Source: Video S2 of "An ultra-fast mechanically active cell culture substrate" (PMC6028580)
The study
The authors build a small transparent cell stretcher, a dielectric elastomer actuator. Cells grow on a thin silicone membrane carrying stretchable electrodes, and high voltage across the electrodes deforms the membrane. They test the device's mechanics and its use under a microscope.

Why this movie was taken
It is part of the live fluorescence imaging tests. Human lung carcinoma A549 cells on the fibronectin-coated membrane are stained live with Hoechst (DNA, blue) and MitoTracker Green FM (mitochondria, green) and imaged on a Nikon A1r confocal microscope. The file opens and closes with title cards. Between them are short animations showing images taken at rest (0 V) and in the actuated state (3 kV on the vertical electrodes, intended to apply tensile strain along the x-axis). They are not continuous recordings of the motion. The first is at 10x (a small cell population); the second and third are at 40x (single cells). The available description is cut off, so any later clips are uncertain. Real-time interval and scale are not given.

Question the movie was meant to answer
What happens to the positions and shapes of the nuclei, mitochondria and cells between the rest and actuated states?

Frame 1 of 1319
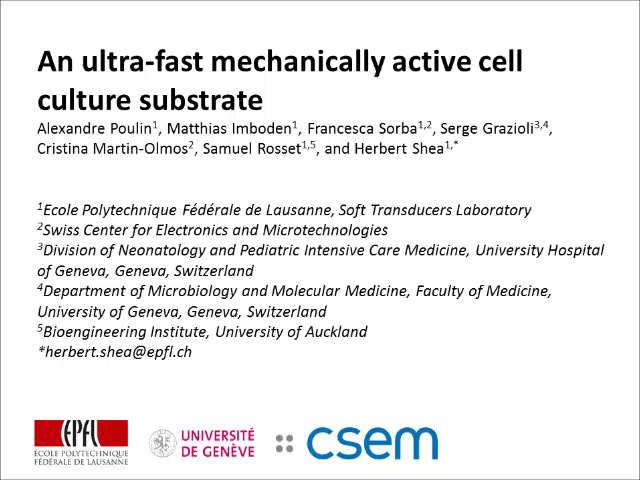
The system is an epithelial culture of A549 cells, a human lung carcinoma line with alveolar type II-like traits, attached to a thin, stretchable silicone membrane. In adherent cells like these, integrins bind the fibronectin coating and gather into focal adhesions, which couple the membrane to actin. Actin and intermediate filaments in turn reach the nucleus through LINC complexes in its envelope, while mitochondria lie along microtubules in the surrounding cytoplasm. Lung epithelium is stretched at every breath, so such a chain normally carries strain from the matrix inward, and can convert it into signals such as calcium entry or YAP activity.

The experiment compares cells at rest with cells at 3 kV, when the membrane should lengthen along the x-axis. Hoechst marks nuclear DNA and MitoTracker Green marks mitochondria, so together they can show whether organelles simply ride with the membrane or also change shape. The nucleus is usually stiffer than the cytoplasm and may deform less. Actin and adhesions are unlabelled, so force transmission through them must be inferred.

The state of the cells is still unknown: this opening frame is a title card and shows no culture, so it gives no evidence yet about cell density, attachment, health or strain.

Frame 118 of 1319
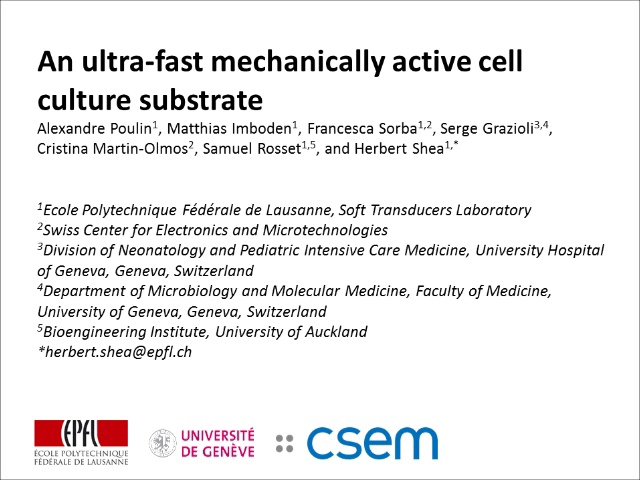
The A549 culture has not yet been shown: the opening title card stays unchanged through this interval, so the cells' density, attachment, health and response to stretch are all still unknown. The unchanging card is also no sign of a stable resting state, because no nucleus or mitochondrion has been imaged.

When the cells do appear, the spacing between Hoechst-labelled nuclei will be the first useful readout. If the cells are well anchored to fibronectin, neighbouring nuclei should move apart along the stretch axis as the membrane lengthens. If the whole field merely shifts, nuclei will change position but keep their spacing, which would show transport of the cells and not strain.

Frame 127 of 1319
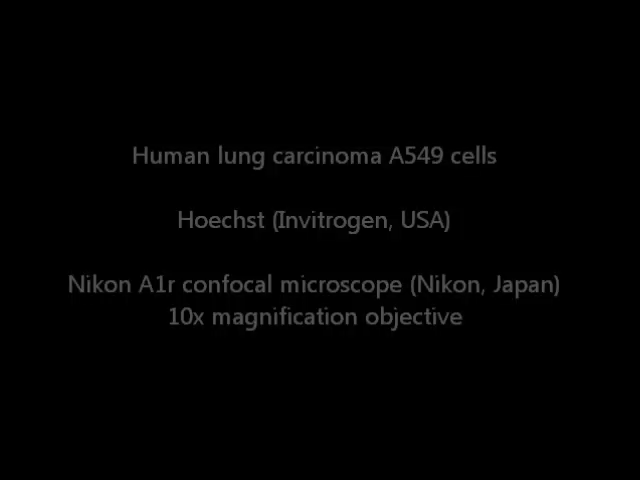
The A549 cells are still out of view, but a caption now introduces the first clip and lists only Hoechst, at 10x. That narrows my opening note, which treated Hoechst and MitoTracker as a pair throughout: the coming population view will probably report nuclei alone, leaving mitochondria and cell outlines to the 40x clips.

Hoechst crosses the intact plasma membrane and fluoresces strongly once it binds the minor groove of AT-rich DNA, so it labels nuclei in living cells. It also enters dead cells, so a bright nucleus will not by itself prove viability. Each nucleus can serve as a position marker for its cell, but it is an indirect one, because it sits above the membrane and is held by the cytoskeleton. At this magnification, spacing between nuclei should be a better readout than small changes in nuclear shape.

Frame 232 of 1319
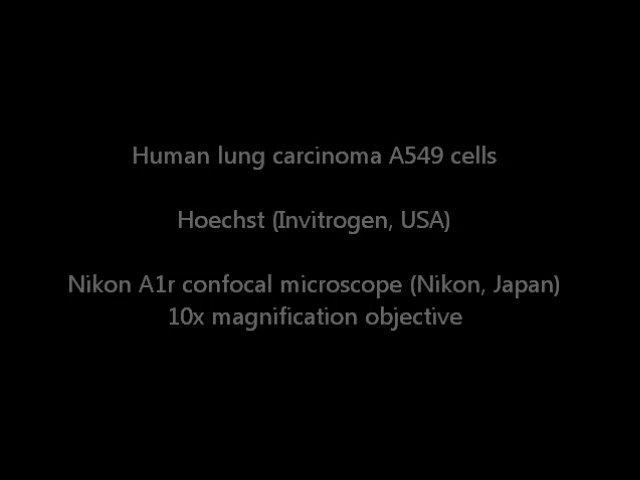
The A549 cells have still not been shown: the same 10x Hoechst caption fills this interval and is now fading, so nothing has been learned about how the nuclei sit at rest or under load. The caption's change in brightness is an editing fade, not a Hoechst signal.

One point matters for reading the clip that should follow. Because it will compare images of two states, 0 V and 3 kV, it can show how far nuclei are displaced but not how fast. A passive elastic response and a slower, active one, such as actin remodelling or cell reorientation, would have to be told apart by other means. If nuclei return to their original places whenever the membrane relaxes, that would fit elastic carriage by the substrate, though repeated display of the same image pair would look identical and would prove nothing about recovery.

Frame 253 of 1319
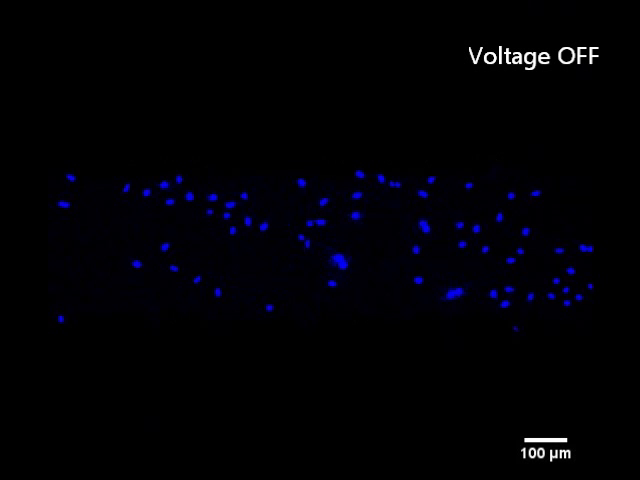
The A549 cells are now visible at rest (0 V) as a sparse, patchy population. Hoechst marks roughly 65 to 70 nuclei, typically about 20 µm long and 15 µm wide by the scale bar, over a strip about 1.3 mm long. This settles the density question: the culture is well below confluence. Nuclear centres typically lie almost 50 µm from their nearest neighbour, so most strain would probably reach these cells through fibronectin adhesions, with cell-cell junctions contributing mainly inside the denser groups. Cell edges are unlabelled, so actual contacts cannot be seen.

Nearly all nuclei lie within a straight-edged strip, probably the clear window between opaque electrodes and not a limit to cell growth. Most are compact ovals without a clear shared orientation. Two larger, hazier Hoechst patches are probably overlapping nuclei or piled-up cells, which may be less firmly anchored and make poor strain markers.

The nuclei hold their positions throughout, as expected for one displayed still, giving a baseline for spacing under load.

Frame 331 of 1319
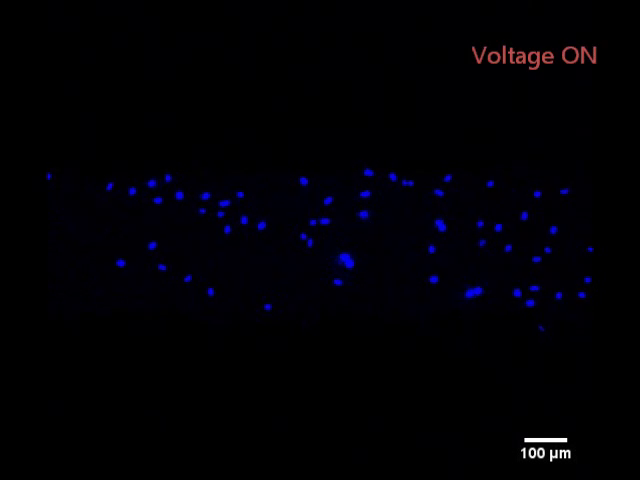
The A549 cells are carried apart along the x-axis by the lengthening membrane. In the 3 kV state, nuclei move outward from a nearly stationary zone, and their displacement grows in proportion to distance from it. Widely separated nuclei end up about 11% farther apart, whether they sit in sparse or crowded regions, while spacing across the strip hardly changes. This is nearly uniaxial strain, and its uniformity suggests firmly attached cells following the substrate rather than crawling, probably through integrin adhesions.

The hazy Hoechst patches move with the same pattern, so my doubt about them as strain markers was unfounded. Nuclei near both ends leave the imaged field, so their disappearance does not indicate detachment.

The nuclei themselves do not lengthen to match. An 11% gain in one 20 µm nucleus is close to the resolution limit here, but averaged over about 30 isolated nuclei, length along x changes by no more than about 2%. The nucleus therefore seems largely shielded, probably by its lamina-stiffened envelope. The nuclei reoccupy their resting positions at voltage off, but alternating stills cannot establish elastic recovery.

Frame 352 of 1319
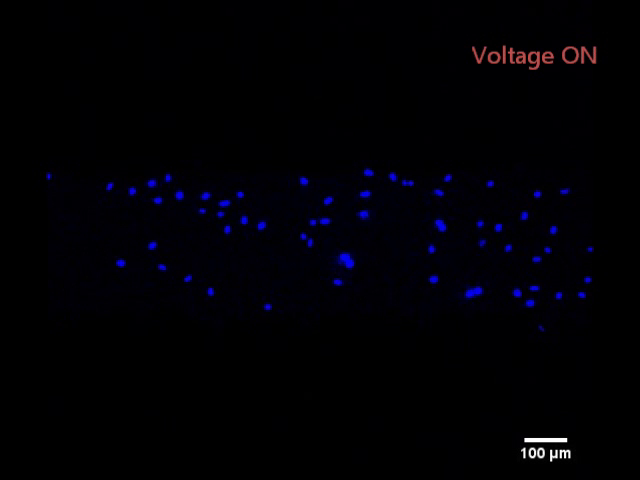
The A549 cells remain in the stretched state at 3 kV, and every Hoechst-labelled nucleus keeps the position and spacing described in the previous note. This is what one displayed still would give, so it does not show that the cells hold their adhesions or that the membrane holds its strain without creep.

Slower responses therefore stay untested. In other adherent cells, a sustained or repeated stretch can reinforce focal adhesions within minutes and turn actin fibres away from the stretch axis over longer periods, but a single image of nuclei cannot report either.

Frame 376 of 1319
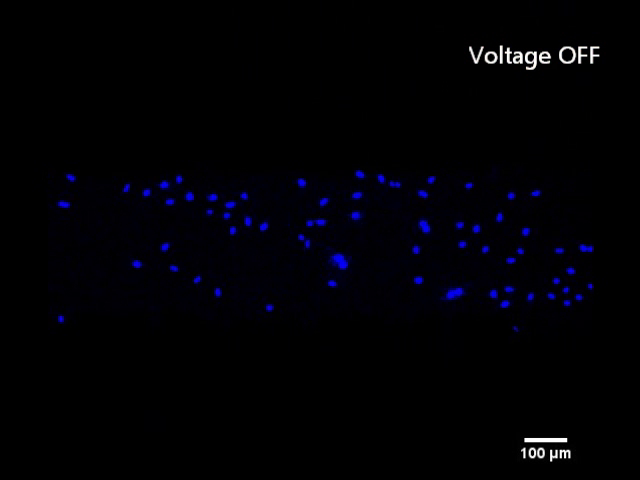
The A549 cells are back in the resting arrangement: the Hoechst-labelled nuclei converge along the x-axis toward the same nearly stationary zone, and widely separated pairs lose the roughly 11% of extra spacing. Nuclei that had been carried beyond both ends of the field reappear, consistent with displacement rather than detachment. The switch is a jump between two stills, followed by an unchanging image, so it gives no relaxation speed and no new evidence of recovery.

Spacing across the strip again differs by less than about 1% between states. The stretched substrate therefore has about 12% more area than at rest, and silicone, being almost incompressible, must thin to supply it. Attached cells probably spread their basal surfaces to match. In other work, alveolar epithelial cells meet such demands by unfolding plasma membrane or adding lipid by exocytosis, but neither process is labelled here.

The nuclei are no narrower along x at rest on average, which again indicates that the membrane's strain is mostly not passed on to nuclear shape.

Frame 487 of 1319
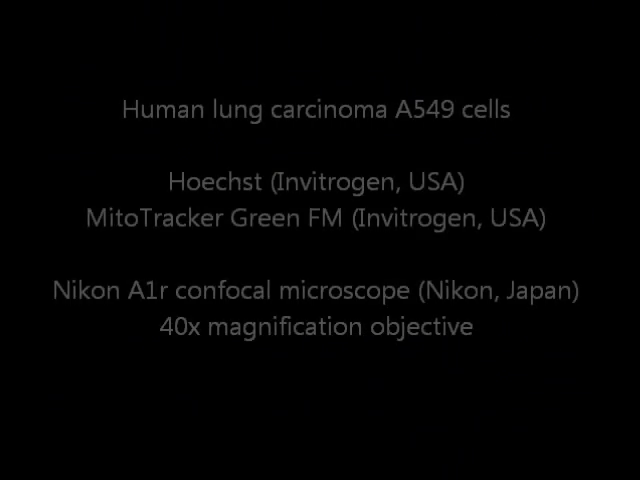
The A549 cells repeat the same two arrangements, spread by about 11% along x at 3 kV and returned at voltage off, with the same nuclei in the same places each time. As these are replayed stills, the match adds no evidence of reversibility or fatigue. Hoechst brightness of most nuclei is the same in both states, and a few differ slightly in either direction; DNA content would not change with a brief stretch, so small focal differences are likelier.

A caption now introduces 40x imaging with Hoechst and MitoTracker Green FM. This dye enters live cells and binds thiols on mitochondrial proteins, so it mainly reports where mitochondria are; its brightness is a poor measure of respiration. The coming clip can test strain inside a cell: 11% of a 20 µm nucleus would be about 2 µm, which should be resolvable. If the lamina shields the nucleus, as the 10x average suggests, it should lengthen less than the mitochondrial network around it.

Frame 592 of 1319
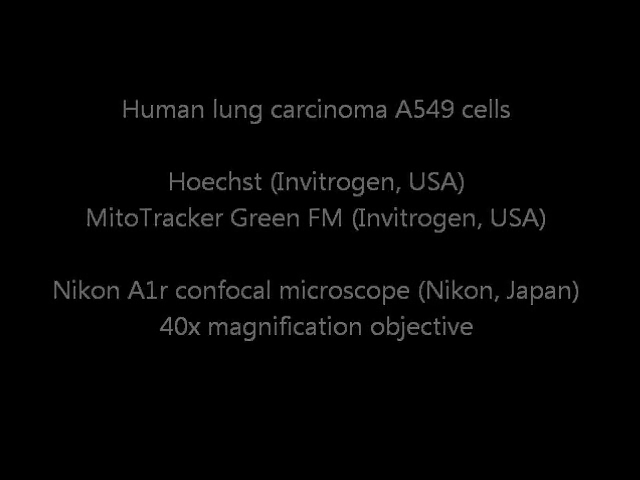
The A549 cells are out of view: the 40x caption fills this interval and is now fading, so nothing new is known about their nuclei or mitochondria under strain.

Mitochondria will need more careful reading than nuclei. In living cells they travel along microtubules and divide and fuse over seconds to minutes, and the time between the 0 V and 3 kV images is unknown. Strain passed on through the cytoskeleton should shift neighbouring mitochondria coherently, in proportion to their separation along x, whereas motor-driven movement should scatter individual ones in unrelated directions.

Focus is the other rival explanation. A confocal section through a different height of a domed nucleus would probably change its outline along both axes, while uniaxial strain should lengthen it mainly along x.

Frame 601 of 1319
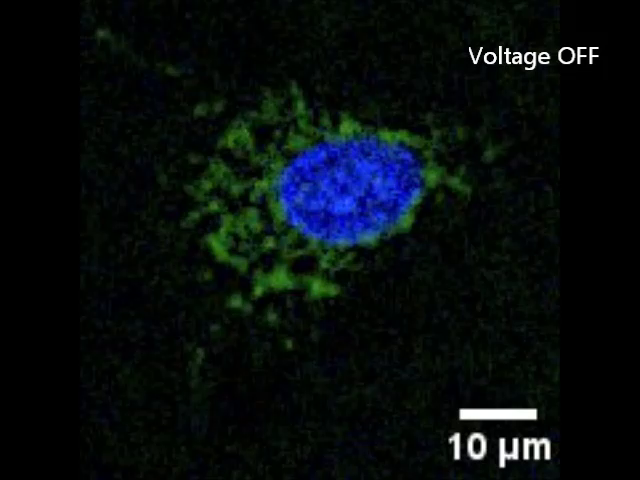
A single A549 cell is now shown at rest (0 V), its mitochondria gathered around an interphase nucleus. Hoechst fills a smooth oval about 19 by 14 µm, with no condensed chromosomes or fragmentation; its fine mottling mixes chromatin texture with detector noise. MitoTracker marks short rods and clumps that hug the nuclear rim and spread about 12 µm to one side but only about 6 µm to the other. This lopsided distribution probably reflects microtubule organisation and cell shape, though neither is labelled. The separate pieces need not be fragmented mitochondria, since a thin confocal section cuts winding tubules into short segments.

The nucleus already lies with its long axis near x, so elongation in that direction is not itself a stretch response. This resting image sets the reference: if the nucleus follows the 11% strain measured at 10x, it should lengthen by about 2 µm, while the clumps around it offer landmarks for cytoplasmic strain.

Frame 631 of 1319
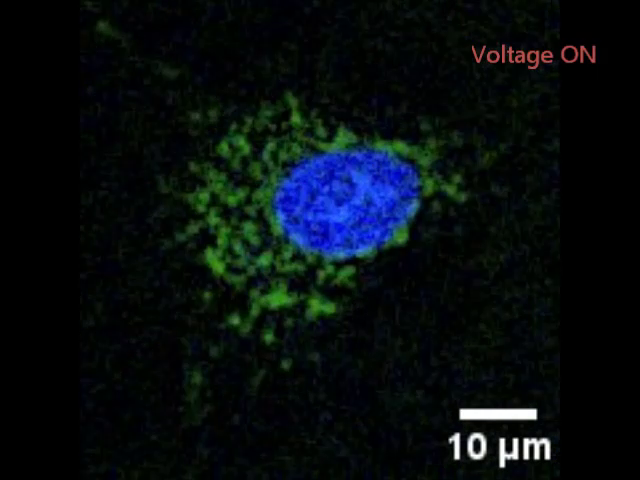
The A549 cell deforms, but not as I predicted: it shows no 11% lengthening along the horizontal axis I had taken as x. Instead, mitochondrial landmarks above the nucleus move down by about 1 µm and those below by about 2.5 µm, so the cytoplasm lengthens top to bottom by roughly 5%, with no measurable gain in width. The field may be rotated relative to the 10x clip, or local strain may differ.

Because neighbouring mitochondria shift coherently, the cell is probably strained through its adhesions and cytoskeleton, on top of an overall displacement, rather than rearranged by motors. The nucleus is carried down about 1.6 µm but gains only about 2 to 3% in height and hardly any width. This fits a lamina-stiffened nucleus that takes up less strain than the cytoplasm.

Mitochondria look more punctate, which a slightly different focal plane or a brighter image could explain, so this is not evidence of fission. Much of the Hoechst pattern inside the nucleus persists, shifted with its outline, so the two sections overlap and nothing indicates chromatin remodelling. The jump between stills gives no rate.

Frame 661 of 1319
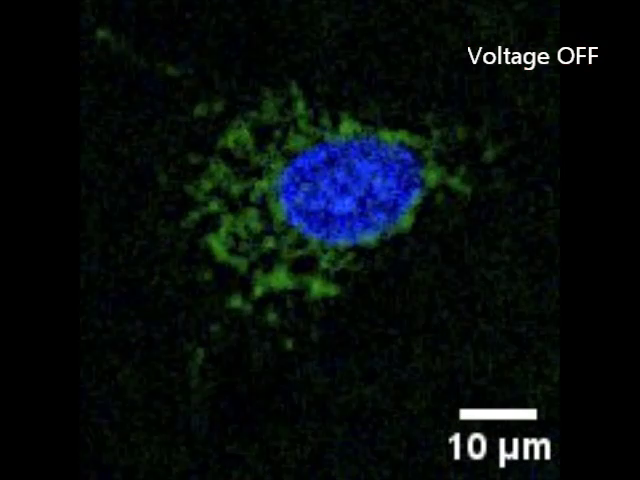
The A549 cell is shown relaxed again: its mitochondria shift back up and draw closer together top to bottom. Clumps below the nucleus shift by about 2.2 to 2.5 µm, the nucleus by about 1.6 µm, and those just above it by rather less. Faint MitoTracker-positive points at the far periphery, about 45 µm apart at 3 kV, lie about 42 µm apart at rest. That is nearly 8% strain, so my 5% may be low for the wider area. It is closer to the 11% seen at 10x and makes a rotated field likelier than weak local strain.

The nucleus is only about 0.3 µm shorter at rest. Following 5 to 8% strain would change its height by roughly 0.7 to 1.1 µm, so it probably resists deformation or is partly uncoupled from the basal cytoplasm, though a focus change could hide some of the strain.

The mitochondria again look less punctate, but as the stills alternate, this shows neither fusion nor elastic recovery.

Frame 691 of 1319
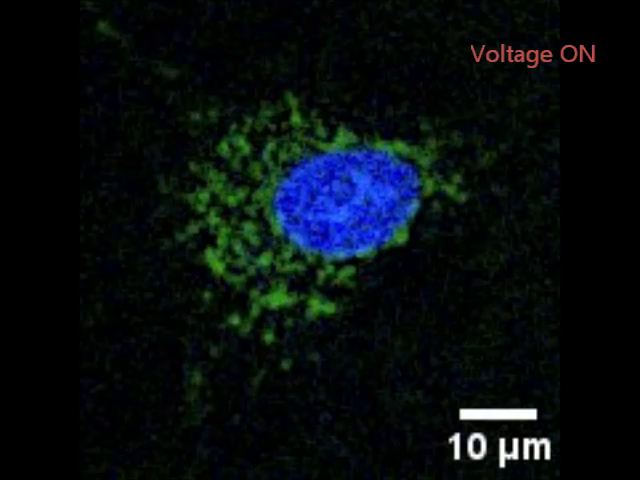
The A549 cell returns to its stretched arrangement at 3 kV after an unchanging resting image, and mitochondria, nucleus and periphery shift by the same amounts I reported before. This is probably the same pair of stills replayed, so it tests neither repeatability nor speed.

The strain is uneven across the cell. Mitochondrial landmarks above and below the nucleus separate by about 5%, while the nucleus is carried down about 1.6 µm and gains only about 2 to 3% in height. A faint MitoTracker-positive point beyond the upper-left edge moves slightly the opposite way. My 8% figure depended on that one point, which may belong to a thin process or a neighbouring cell, so it is weak evidence that strain in the cell body approaches 11%.

One plausible reading is that thin peripheral cytoplasm, close to the fibronectin, follows the membrane fully, while the stiff nucleus and thicker cytoplasm around it are partly shielded. Locally varying adhesion, or a focal shift, could produce the same gradient.

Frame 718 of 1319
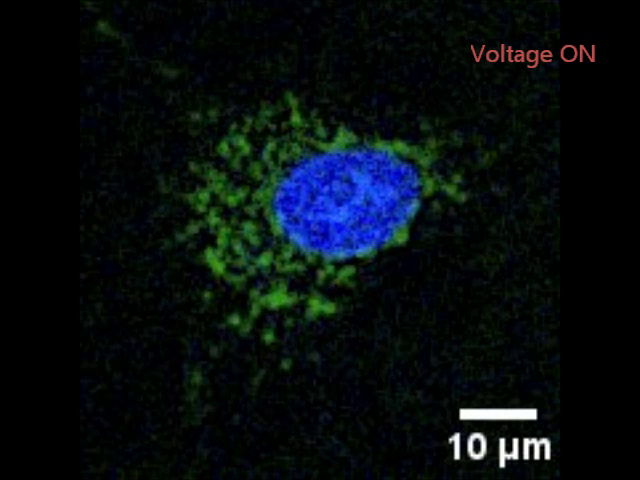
The A549 cell stays in its stretched arrangement at 3 kV, with no visible change in the nucleus, the mitochondria around it or the faint MitoTracker-positive points at the periphery. Even the fine mottling over the nucleus, which is partly detector noise, keeps the same pattern, so this is one held image and not a cell watched over time.

The stillness of the mitochondria is therefore no sign that stretch has stalled their transport along microtubules or halted fission and fusion. It also cannot show whether the nucleus slowly yields under sustained load. In other work, isolated nuclei and nuclei in living cells behave viscoelastically, so the small nuclear strain I measured could depend on how long the voltage had been on when the image was taken, which is not stated.

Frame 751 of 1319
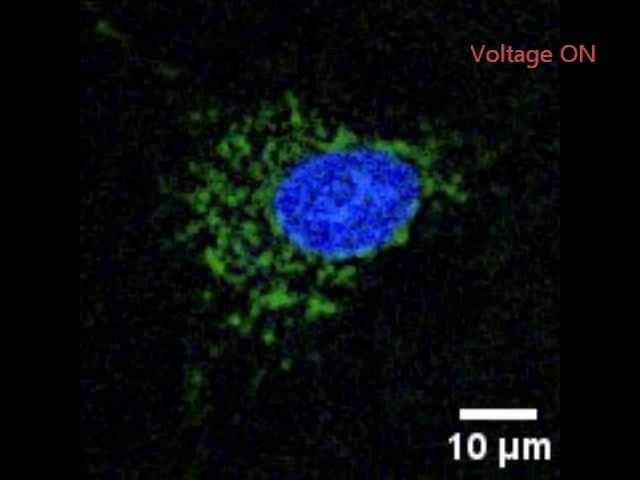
The A549 cell passes through its resting arrangement and is stretched again at 3 kV, with mitochondria and nucleus returning to the positions already described. This is most likely the same image pair replayed, so it gives no new evidence of elastic recovery or fatigue resistance.

One pair of mitochondrial clumps below the nucleus helps with interpretation. MitoTracker shows them dimly bridged at rest but separate at 3 kV, yet the distance between them barely changes, and the gap opens sideways, across the direction in which this cell lengthens. Pulling the organelle apart would more likely open a gap along the stretch. A tubule slipping out of the optical section is therefore more plausible than stretch-induced fission, although mechanical constriction can trigger Drp1-driven division within about one to five minutes [PMC5679753], and the time between the two stills is unknown.

Part of the Hoechst mottling matches between the states once the nucleus is aligned, so the sections share chromatin and the small nuclear strain is not just a comparison of unrelated heights. The match is incomplete, from noise or a modest focal shift, so the value remains provisional.

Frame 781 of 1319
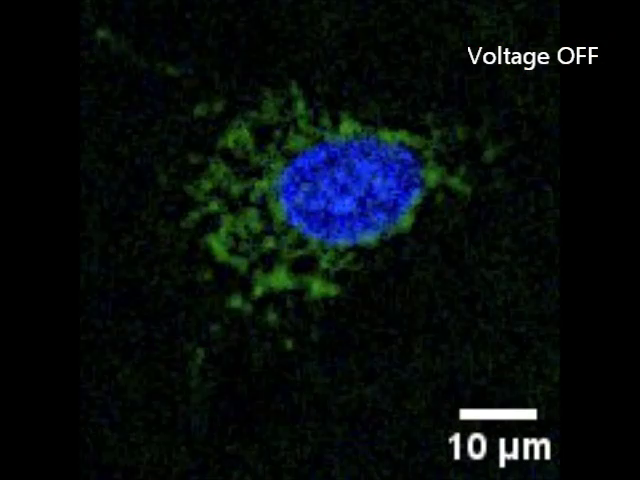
The A549 cell is shown relaxed again at 0 V. Its nucleus moves up by about 1.6 µm, between the shifts of mitochondrial landmarks just above it (about 1.1 µm) and below it (about 2.3 µm). That is about what even strain across the perinuclear region would predict for its centre, so the nucleus keeps its place in the cytoplasm although its height changes by only about 2 to 3%. Such behaviour suggests a stiff body held in a deforming network, probably by intermediate filaments, actin and LINC complexes, all unlabelled here.

A second faint MitoTracker-positive point at the upper left barely moves between the states, so the wider strain of roughly 7 to 8% still rests on the outermost point alone. The lower periphery shows only about 5%, which weakens my suggestion that all thin peripheral cytoplasm follows the membrane fully; uneven adhesion may fit better.

The switch again joins two stills, so it shows neither relaxation speed nor recovery.

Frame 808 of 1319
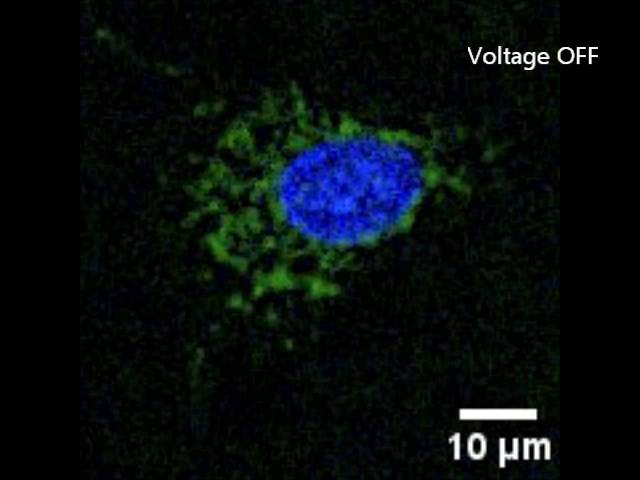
The A549 cell stays in its resting arrangement at 0 V, and neither the nucleus nor the MitoTracker-marked mitochondria change. Because the Hoechst mottling and background noise also persist, this is a held still. It cannot show whether the cytoplasm creeps back after unloading, or whether mitochondrial transport continues at rest.

The resting view adds a caution about the periphery. The two faint MitoTracker-positive points at the upper left lie about 10 µm apart along one dim streak pointing toward the cell body. They probably belong to the same structure, perhaps mitochondria in a thin process of this cell or the edge of a neighbour, yet only the outer point clearly shifted with voltage. The 7 to 8% wider strain is therefore insecure. If the streak belongs to a neighbour, the measurement would report membrane strain between cells instead of strain within this one. Without a plasma-membrane or actin label, these cannot be separated.

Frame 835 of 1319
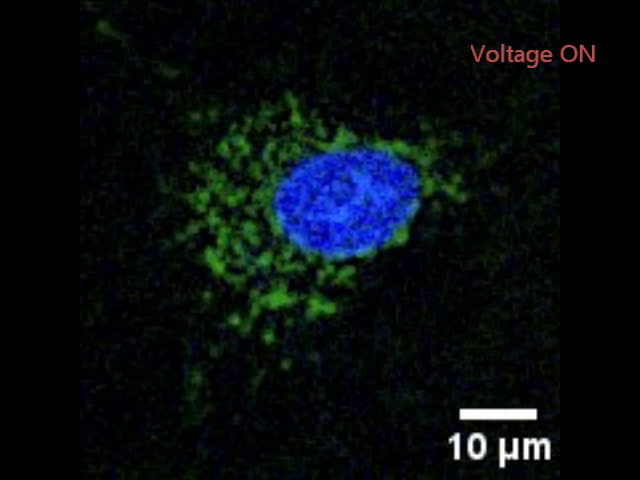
The A549 cell is shown stretched at 3 kV again, jumping straight to its earlier arrangement and then holding it. The nucleus is carried down by about 1.6 µm and mitochondria below it by about 2.4 µm, so this is probably the replayed pair and adds no evidence of repeatability.

The nuclear interior offers a further clue about focus. In the stretched image, Hoechst reveals a round, dim patch edged by brighter chromatin, possibly a nucleolus, which is less distinct at rest. Stretch is unlikely to create a nucleolus, so a slightly different optical section, a brighter image or less noise explains this better. As other parts of the chromatin pattern stay in register with the nuclear outline, the focal change is probably small, but the modest gain in nuclear height remains a provisional measure of stiffness.

